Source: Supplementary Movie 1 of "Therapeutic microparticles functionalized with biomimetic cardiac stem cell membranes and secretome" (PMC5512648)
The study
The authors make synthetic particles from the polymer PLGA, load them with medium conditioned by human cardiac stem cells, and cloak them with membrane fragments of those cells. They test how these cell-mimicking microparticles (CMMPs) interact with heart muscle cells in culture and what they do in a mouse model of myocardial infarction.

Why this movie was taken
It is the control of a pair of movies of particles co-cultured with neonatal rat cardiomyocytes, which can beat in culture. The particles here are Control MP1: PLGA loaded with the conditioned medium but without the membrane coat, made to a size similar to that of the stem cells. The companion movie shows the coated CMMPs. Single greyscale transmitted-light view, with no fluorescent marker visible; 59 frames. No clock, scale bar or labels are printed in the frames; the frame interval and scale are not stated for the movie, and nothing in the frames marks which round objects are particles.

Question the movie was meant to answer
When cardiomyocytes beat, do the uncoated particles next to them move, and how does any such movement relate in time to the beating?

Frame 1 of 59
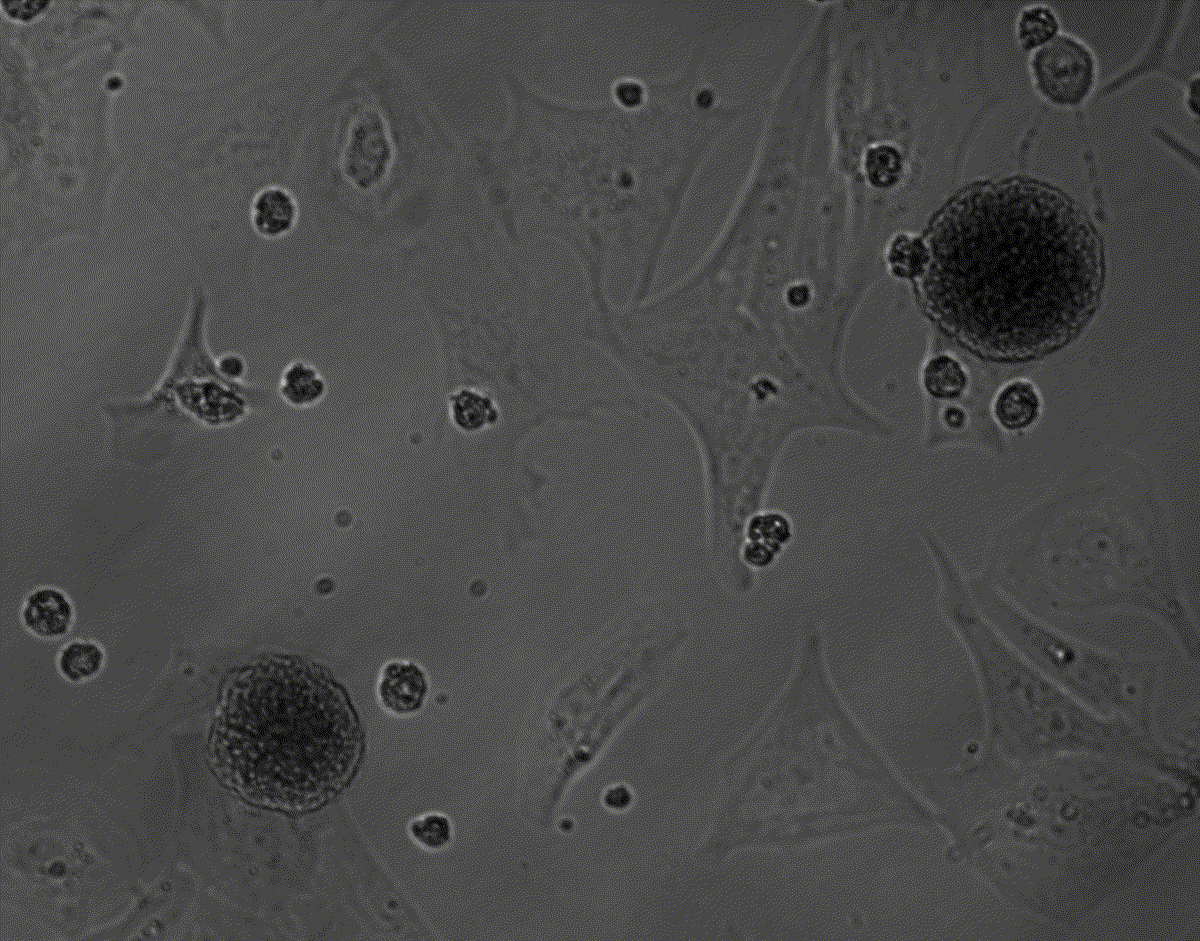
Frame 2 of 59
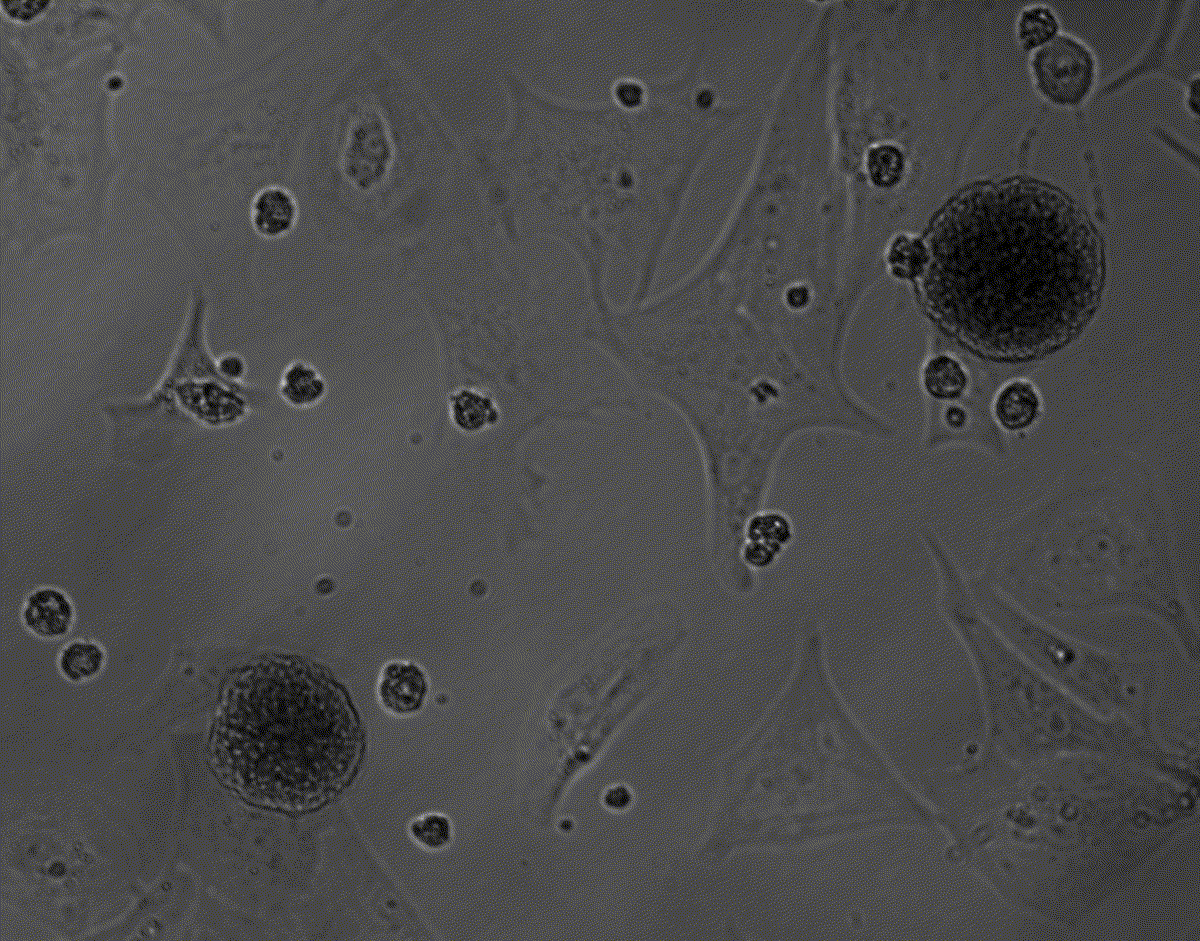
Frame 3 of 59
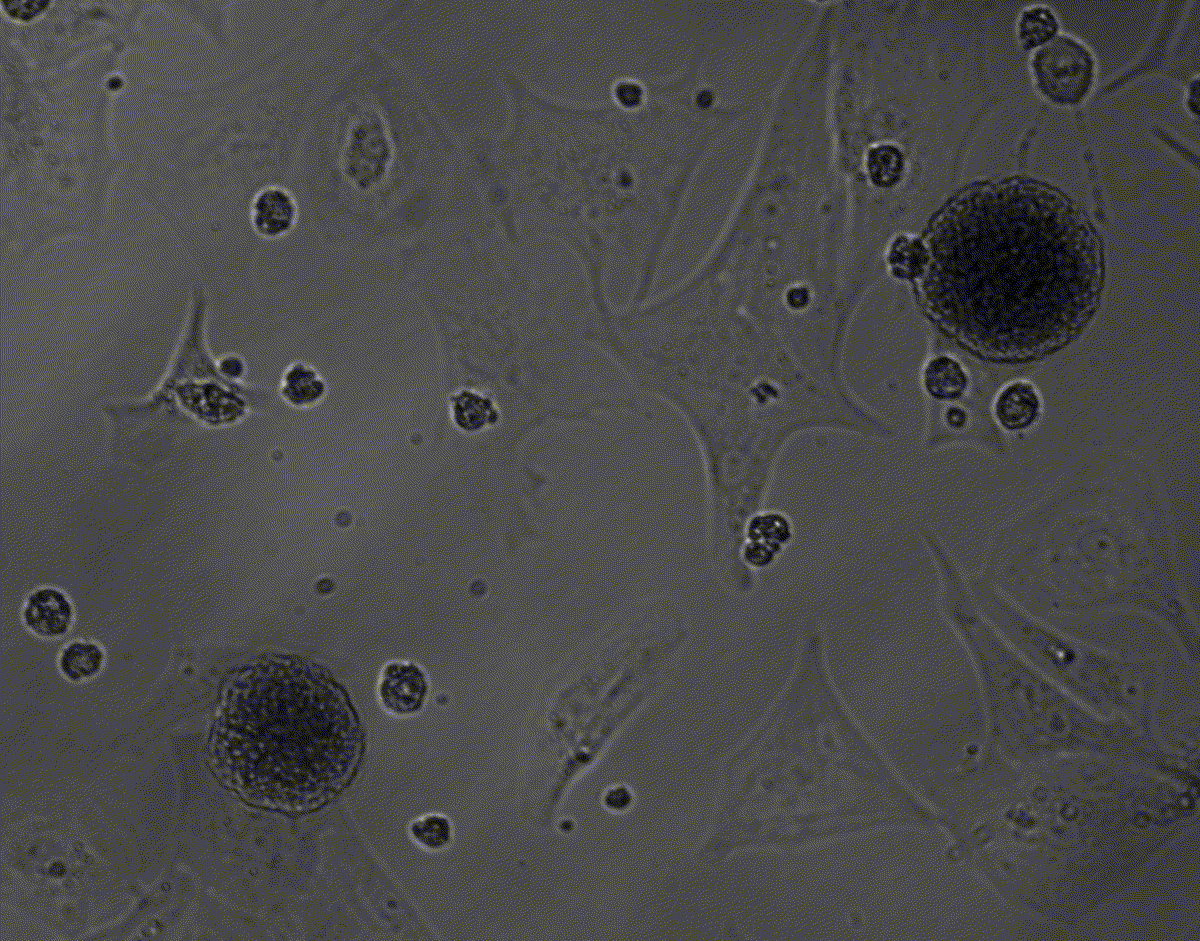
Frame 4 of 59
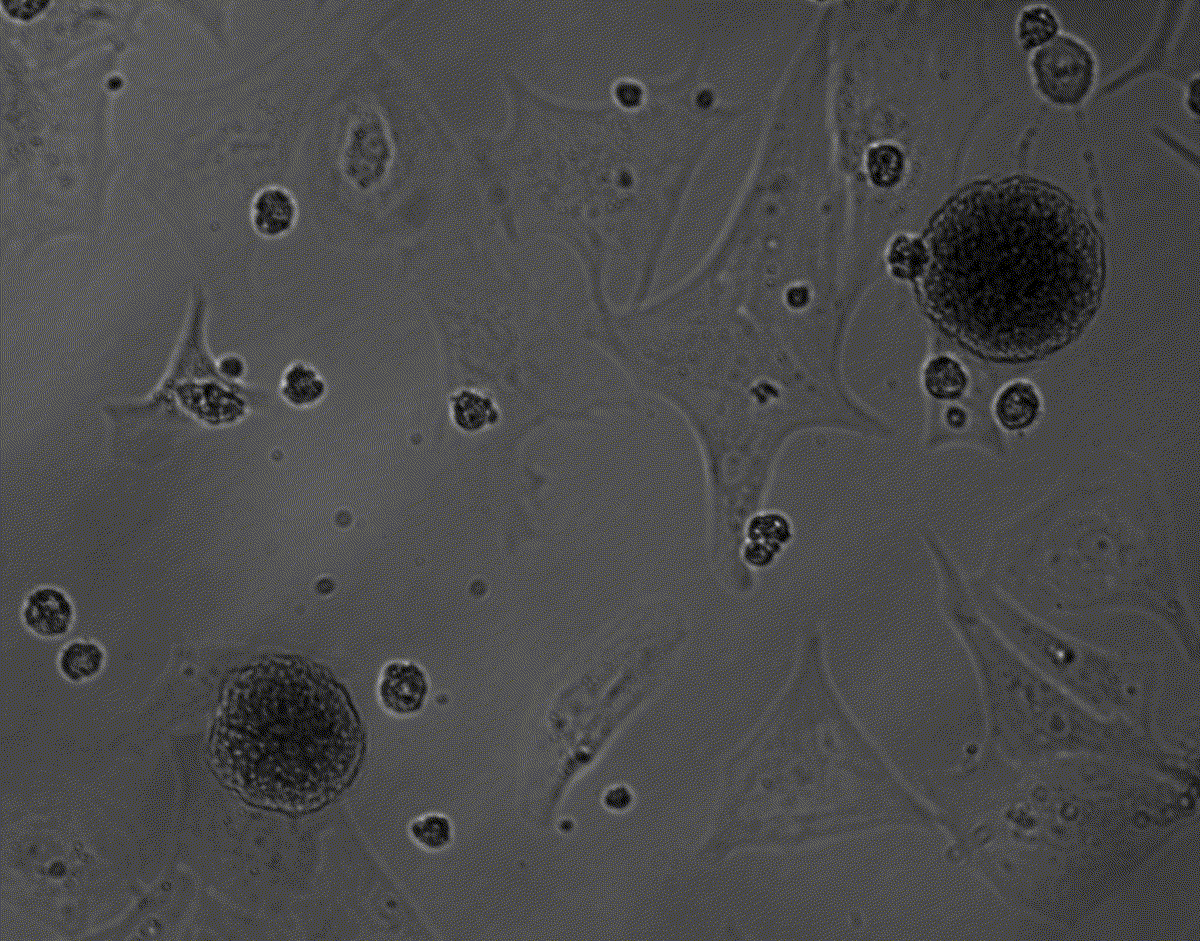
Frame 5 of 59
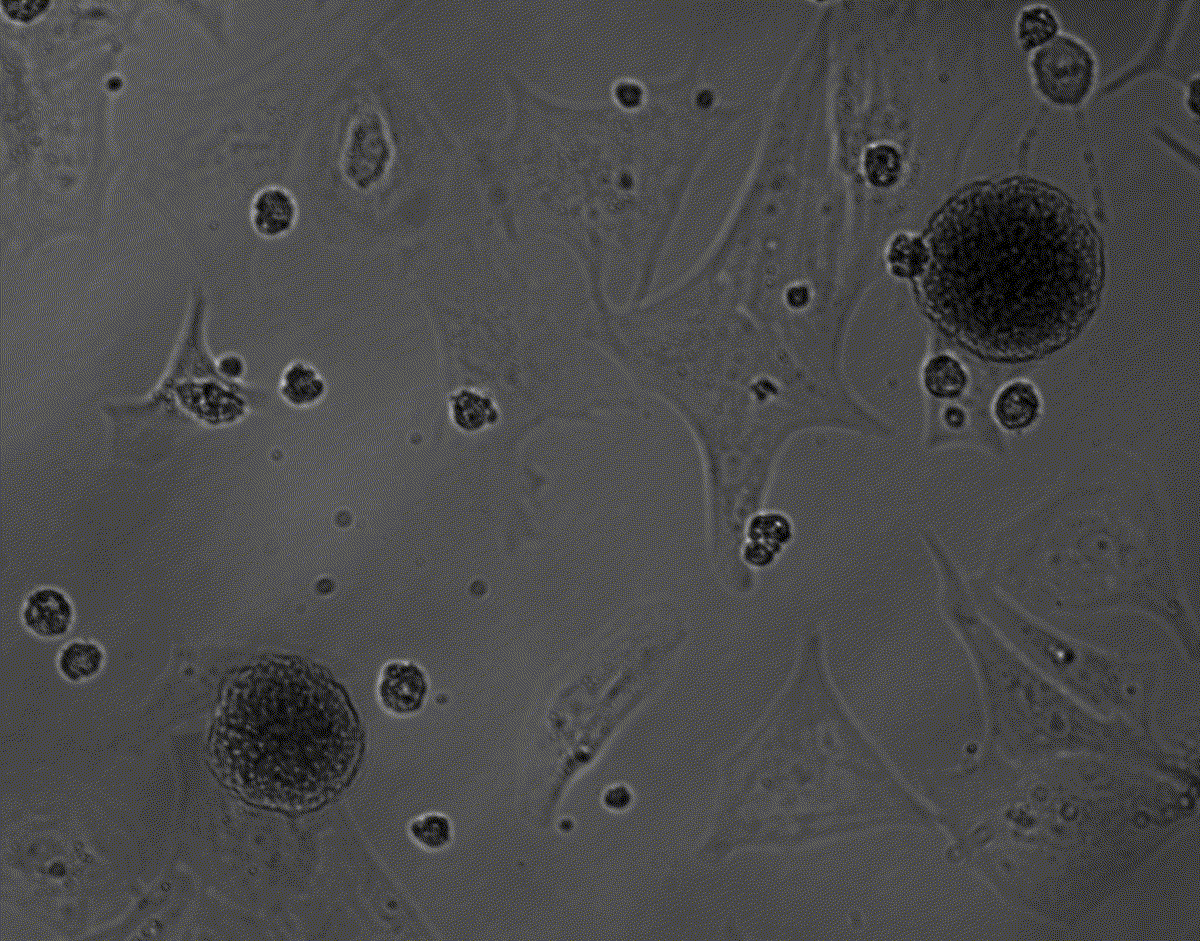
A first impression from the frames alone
Small round bodies move with the beat, so the control's conclusion depends on which objects are the particles. Seen: the rounded body on the elongated cell swings by about 6% of its width in each clear beat, and other small bodies near the upper sphere shift in the same frames, while the large sphere stays still. The large spheres are several times wider than the small bodies and about two to four times as wide as nuclei in spread cells, which is large for particles described as close to stem-cell size. Inference: if some small bodies are uncoated particles rather than rounded cells, bare PLGA can follow a beating cell, and lack of motion would reflect size or load rather than the missing coat. The similar spheres in the coated movie favour the large ones as particles, but nothing here labels them.

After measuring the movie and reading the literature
Small bodies move with the beat; spheres do not
In the control film 4 of 21 small round bodies, all lying on beating heart cells, twitch with the beat while the two large spheres show no clear twitch; the paper's figure points to the large spheres as the particles, but nothing in the film labels either kind of object.

First, what could not be tested: no movie carries a dye or nuclear label, so which round objects are particles cannot be proved from the pixels.

What is seen. Heart cells in this control field contract every four to five frames. Of 21 small round bodies tracked, 4 move clearly with the beat, by 0.9 to 2.2 px, and they lie on or against contracting cells; the largest swing is about 6% of that body's width. Cell texture gives an independent, matching beat clock. The reader's wording is slightly broad: of three bodies at the cell under the sphere, one moves, one is doubtful and one is still. Of the two large spheres, neither moves clearly (0.09-0.14 px), and injected 0.3 px shifts are recovered. The lower sphere has a borderline trace (p=0.06).

What the objects are is inferred. Fig 3f reuses this frame and in the coated companion places 4 of 4 "synchronized" circles on large spheres. Its scale bar makes the spheres about 20-24 um, near the published size, and the small bodies about 5-6 um. By eye the small bodies look like rounded or dying cells and debris. Against this, nuclei look too small by that bar, so it may be off, and dye-positive particles below 10 um exist in a coated batch. I give about 10% to at least one mover being bare PLGA.

The coated movie repeats the small-body motion: 7 of 9 move clearly. There 3 of 4 large coated spheres also move, by 0.42-1.08 px; the fourth is doubtful. That fits the authors' contrast, but the contrast is weaker than it looks. Nothing around the lower control sphere moves (0.01-0.09 px), so it tests nothing, and most patches around the upper one move only 0.08-0.39 px, against up to 1.45 px around a coated sphere. This movie therefore offers one weakly driven control sphere. Coat, size, load and drive cannot be separated here; the reader's caution survives in that form, though not because small bodies are shown to be particles.

Fig 3f already plots about 5% of uncoated particles as synchronized. Features of a beating cell moving with it is ordinary (PMC3984432). The observation is real; its proposed meaning is mostly unproved, and little is new.

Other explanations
Rival 1: some moving small bodies are uncoated PLGA (about 12%). For: no sieving step is stated and dye-positive particles below 10 um appear in a CMMP batch. Against: lumpy look, similar bodies in all four movies, circles on large spheres only. 
Rival 2: size, load or weak drive rather than the missing coat explains the still spheres (not excluded; about 50% that it contributes). For: only 1 of 2 control spheres touches anything moving, and most patches round it move 0.08-0.39 px, against up to 1.3-1.5 px around coated spheres A-C's neighbourhoods (sphere B). In Movie 2 small bodies also tend to move more than spheres. Against: 3 of 4 coated spheres of similar pixel size move 0.42-1.08 px, and sphere D moves 0.42 px although five of six patches round it outside the small body's sector are 0.08-0.14 px or (one) 1.13 px. Patches can include neighbouring bodies, so this is a rough gauge. 
Rival 3: tracking, dither or drift artefact for the four movers (<2%): still neighbours, recovered injections, nearly blank rest-minus-rest picture. Caution for small shifts: in Movie 2 a patch chosen as quiet moved 0.27 px with p=0.0002, perhaps cell texture, so shifts near 0.3 px there deserve little weight. 
Rival 4: the rim body shows the sphere being pulled (<5%): sphere patches show no clear beat shift; the left patch is the nearest (0.21 px, p=0.05).

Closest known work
Nearest opened: PMC5512648, the source: same movie, synchrony of coated and rarely of uncoated particles; the small moving bodies are not mentioned. 
PMC3984432 (opened by keyword): beating of single cardiomyocytes followed label-free from moving patterns in the cell; same in that features of a beating cell move with it; differs in having no particles. 
Abstract only: PMC3357596 (gel-embedded beads displaced by beating neonatal rat cardiomyocytes) and PMC6895104 (image correlation of beating tissue). 
Left as new: only the measured detail that 4 of 21 small unlabelled bodies in this control move while 0 of 2 spheres clearly do, and that the lower sphere's surroundings do not move. No biology is new. No size-matched bare-versus-coated comparison turned up in searches 25-27, 30, 31, 34, 35.

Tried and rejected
Whole-frame difference as a beat clock failed in the main movie because of dither. My first Movie 2 tracking had no jitter removal and my first draft counted 8 of 9 small bodies and all four spheres as moving; the corrected run leaves 7 of 9 and 3 of 4 clear. My first draft also said that similar-sized coated spheres weaken the size/load explanation; measuring the surroundings shows that the control spheres were driven less, so that argument is narrowed. Automatic halo-radius sizing hit the window limit for spheres; sizes were read from images.

